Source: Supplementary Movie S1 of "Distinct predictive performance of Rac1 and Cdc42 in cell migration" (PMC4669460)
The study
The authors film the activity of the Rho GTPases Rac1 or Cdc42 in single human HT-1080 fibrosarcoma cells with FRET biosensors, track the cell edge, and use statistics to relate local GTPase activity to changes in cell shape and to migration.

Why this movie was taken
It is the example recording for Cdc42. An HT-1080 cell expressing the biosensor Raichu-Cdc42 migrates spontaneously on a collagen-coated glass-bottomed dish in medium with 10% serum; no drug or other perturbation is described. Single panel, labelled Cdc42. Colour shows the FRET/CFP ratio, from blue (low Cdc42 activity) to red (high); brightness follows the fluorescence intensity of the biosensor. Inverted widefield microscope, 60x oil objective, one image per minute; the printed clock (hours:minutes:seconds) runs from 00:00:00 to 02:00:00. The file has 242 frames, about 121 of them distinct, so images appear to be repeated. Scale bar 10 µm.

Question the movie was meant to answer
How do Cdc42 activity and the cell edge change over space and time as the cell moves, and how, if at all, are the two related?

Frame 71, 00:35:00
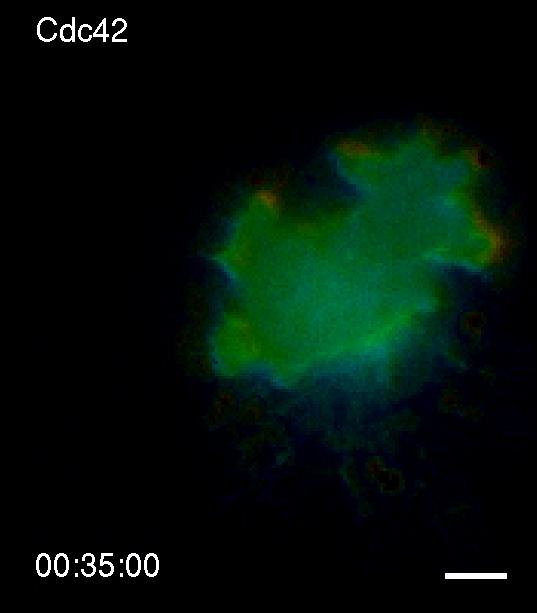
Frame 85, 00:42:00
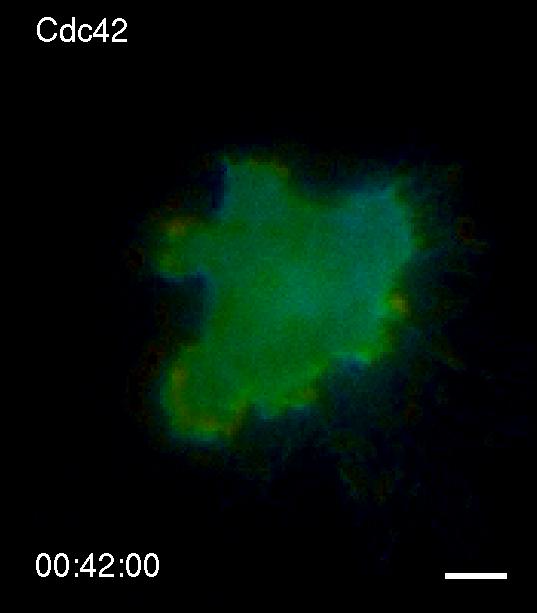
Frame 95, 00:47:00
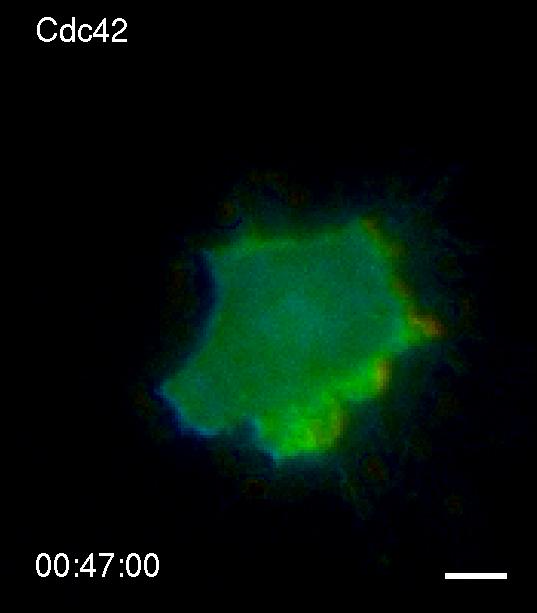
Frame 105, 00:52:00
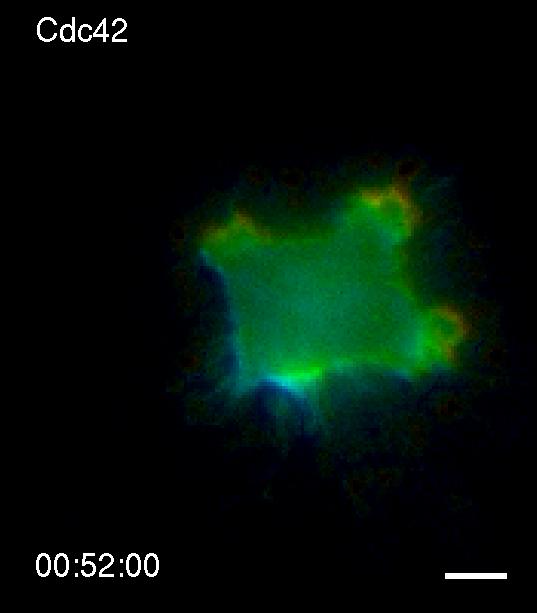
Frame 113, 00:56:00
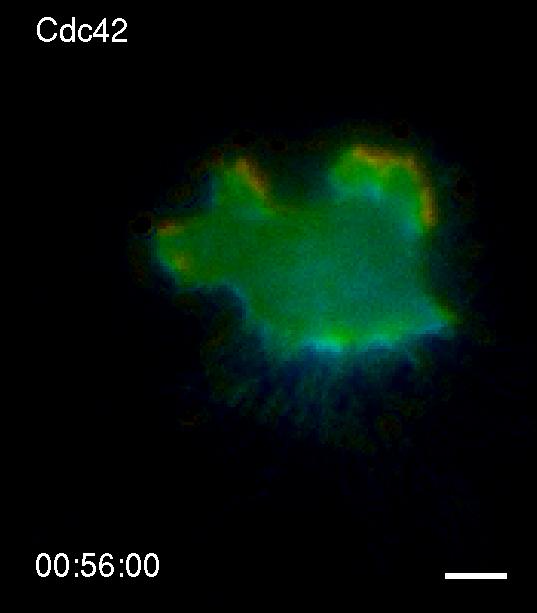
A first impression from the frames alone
A shallow Cdc42 gradient spans much of the cell, and its low side often holds the lobe that retracts next. The ratio differs across broad parts of the body, not only at rims. The upper-right half reads lower than the rest at 37-42 min, and that lobe collapses. The right side reads lower at 56 min, before its lobe fades and flattens by 61 while a lower-left front opens, and again at 75 min before withdrawal at 77. At 92 min the left side reads higher and carries the front. A small channel offset should barely affect smooth interior areas, so this polarity may be safer evidence than rims. It could reflect a cell-scale activator or inhibitor field (guess), but local thickness, focus or uneven background could also produce it.

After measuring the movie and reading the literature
Cdc42 tilt inside the cell trails its movement
In this one crawling cancer cell, Cdc42 activity tilts across the cell body along the direction of movement, but usually a lobe's interior turns low only after the lobe has begun to pull back, so the tilt mostly records movement and does not forecast it.

What could not be tested comes first. There is one Cdc42 cell, no FRET-dead sensor, no thickness measurement and only display colours, so the cause of the gradient is untested.

The gradient itself is there. More than 5 µm inside the edge, ratio tilts across the cell at about 0.73 hue degrees per µm, and a plane explains about a third of the interior variation. Correcting for brightness and edge distance hardly turns it; a small fixed tilt may be background. Its moving part follows the cell: r=0.78 with centroid velocity, alike in both halves, p=0.0005 against surrogates.

The claim that the low side holds the lobe that retracts next does not hold as a rule. In 40 retractions, counted by sector, the interior was below the cell average in 11 the minute before onset, 14 at onset and 34 two minutes after. It was low before onset at some point in 16 and turned low only after onset in 22. Lobes that peaked without a large retraction were low about as often (7 of 23). Of the reader's four times, two are clear: 37-42 min, where the interior truly falls before the collapse, and 92-94 min. The others are mixed or small.

The timing agrees. The tilt matches movement of the preceding one to two minutes best, and interior activity trails edge motion by about 1.4 min at 6.5-9 µm, the rim by 0.7. Low lobes nearly always shrink next, but 86% were already shrinking. With past motion and rim known, interior adds a partial r of about 0.1.

Some results point the other way. The whole-cell tilt keeps a small forecast two minutes ahead (partial r 0.25). In the Rac1 cell the interior was low before onset in 14 of 17 retractions, though there ratio is tied to brightness and polarity is long-lived.

The source paper measured the edge only. It shows that edge motion precedes Cdc42 change in 11 cells, reconstructs migration direction from edge Cdc42 and favours summed local drivers. A Cdc42 gradient reaching about 8 µm inward is published for HeLa cells, and motion before activity for this line and probe. So the interior tilt is best read, by inference, as the inward reach of a known coupling.

A later response deeper inside is an open lead, not a finding: its order breaks after brightness correction, it could be left-behind activity, and the Rac1 cell lacks it. Depth-resolved analysis of the 11 original Cdc42 recordings would decide.

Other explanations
1. Autonomous cell-scale activator/inhibitor field that selects the retracting lobe (about 10%). For: 16 of 40 events low before onset; residual prediction. Against: 22 of 40 turn low only after onset; non-retracting peaks are low about as often (7 of 23 vs 14 of 40); gradient lags movement. A cycle with anticorrelation at about 8-10 min makes 'low now, retracts next' partly automatic.
2. Thickness, focus or uneven background as main cause (about 10%). For: small fixed tilt, widefield, no FRET-dead control; Rac1 ratio follows intensity. Against: intensity correction leaves the Cdc42 gradient intact and its direction swings with the cell. Intensity is only a stand-in for thickness.
3. Delay or offset between channels (under 5%). The field such a delay would make correlates with edge velocity by only 0.04-0.08 at 4.5-9 µm against 0.52-0.53 for hue, but by 0.38 against 0.42 at 9-12 µm, so the deepest band is not safe.
4. Blur from the bright rim: could carry correlation inward, but a synthetic field with no inward delay gives equal lags at all depths (about -1.2 min). Blur may still contribute amplitude in shallow bands.
5. Activity left behind in the lab frame as the edge moves: simulation also lengthens lag with depth to about 6 µm.

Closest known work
Nearest opened: PMC6240110 (2018; passages). Same: Cdc42 FRET gradient falling inward from the protruding edge in randomly migrating HeLa cells (length 8.3 µm, n=19), and sharp Cdc42 gradients favour directionality. Differs: spatial profile, not timing against retraction.
PMC2573959 (2008; passages): same HT1080 line and Raichu probes; edge change precedes Cdc42/Rac1 activity (9 Cdc42 cells). Differs: circles centred on the edge.
PMC4669460 (source, opened): same cell, edge only.
PMC4766498 (passages): Rac1/Cdc42 in induced protrusion and retraction of fibroblasts, with broad basal zones. PMC7380942 (passages): Rac1/RhoA waves into the body before rear retraction; not Cdc42. PMC10724141 and PMC10297213 (passages): in the passages read, mainly edge signals. PMC7971540: abstract only.
What is left as new: only the timing count of interior Cdc42 around retraction onset in one cell.
My searches did not return Kunida 2012, Machacek 2009 or Yang 2016; not read.

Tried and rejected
The reader's forecast claim: rejected as a rule by the count of 40 events. Main cause in intensity: not supported. Chance: half-splits and phase-randomised surrogates exclude it for the gradient-velocity link. Prediction beyond past motion: weak and shared with the rim. Matched static lobes: no advantage in Cdc42, some in Rac1. Channel-delay, no-delay and lab-memory fields simulated (first run, a check, lost its output to warnings). Inward travelling signal as headline: set aside. Not possible here: FRET-dead sensor, thickness, raw channels, more Cdc42 cells.

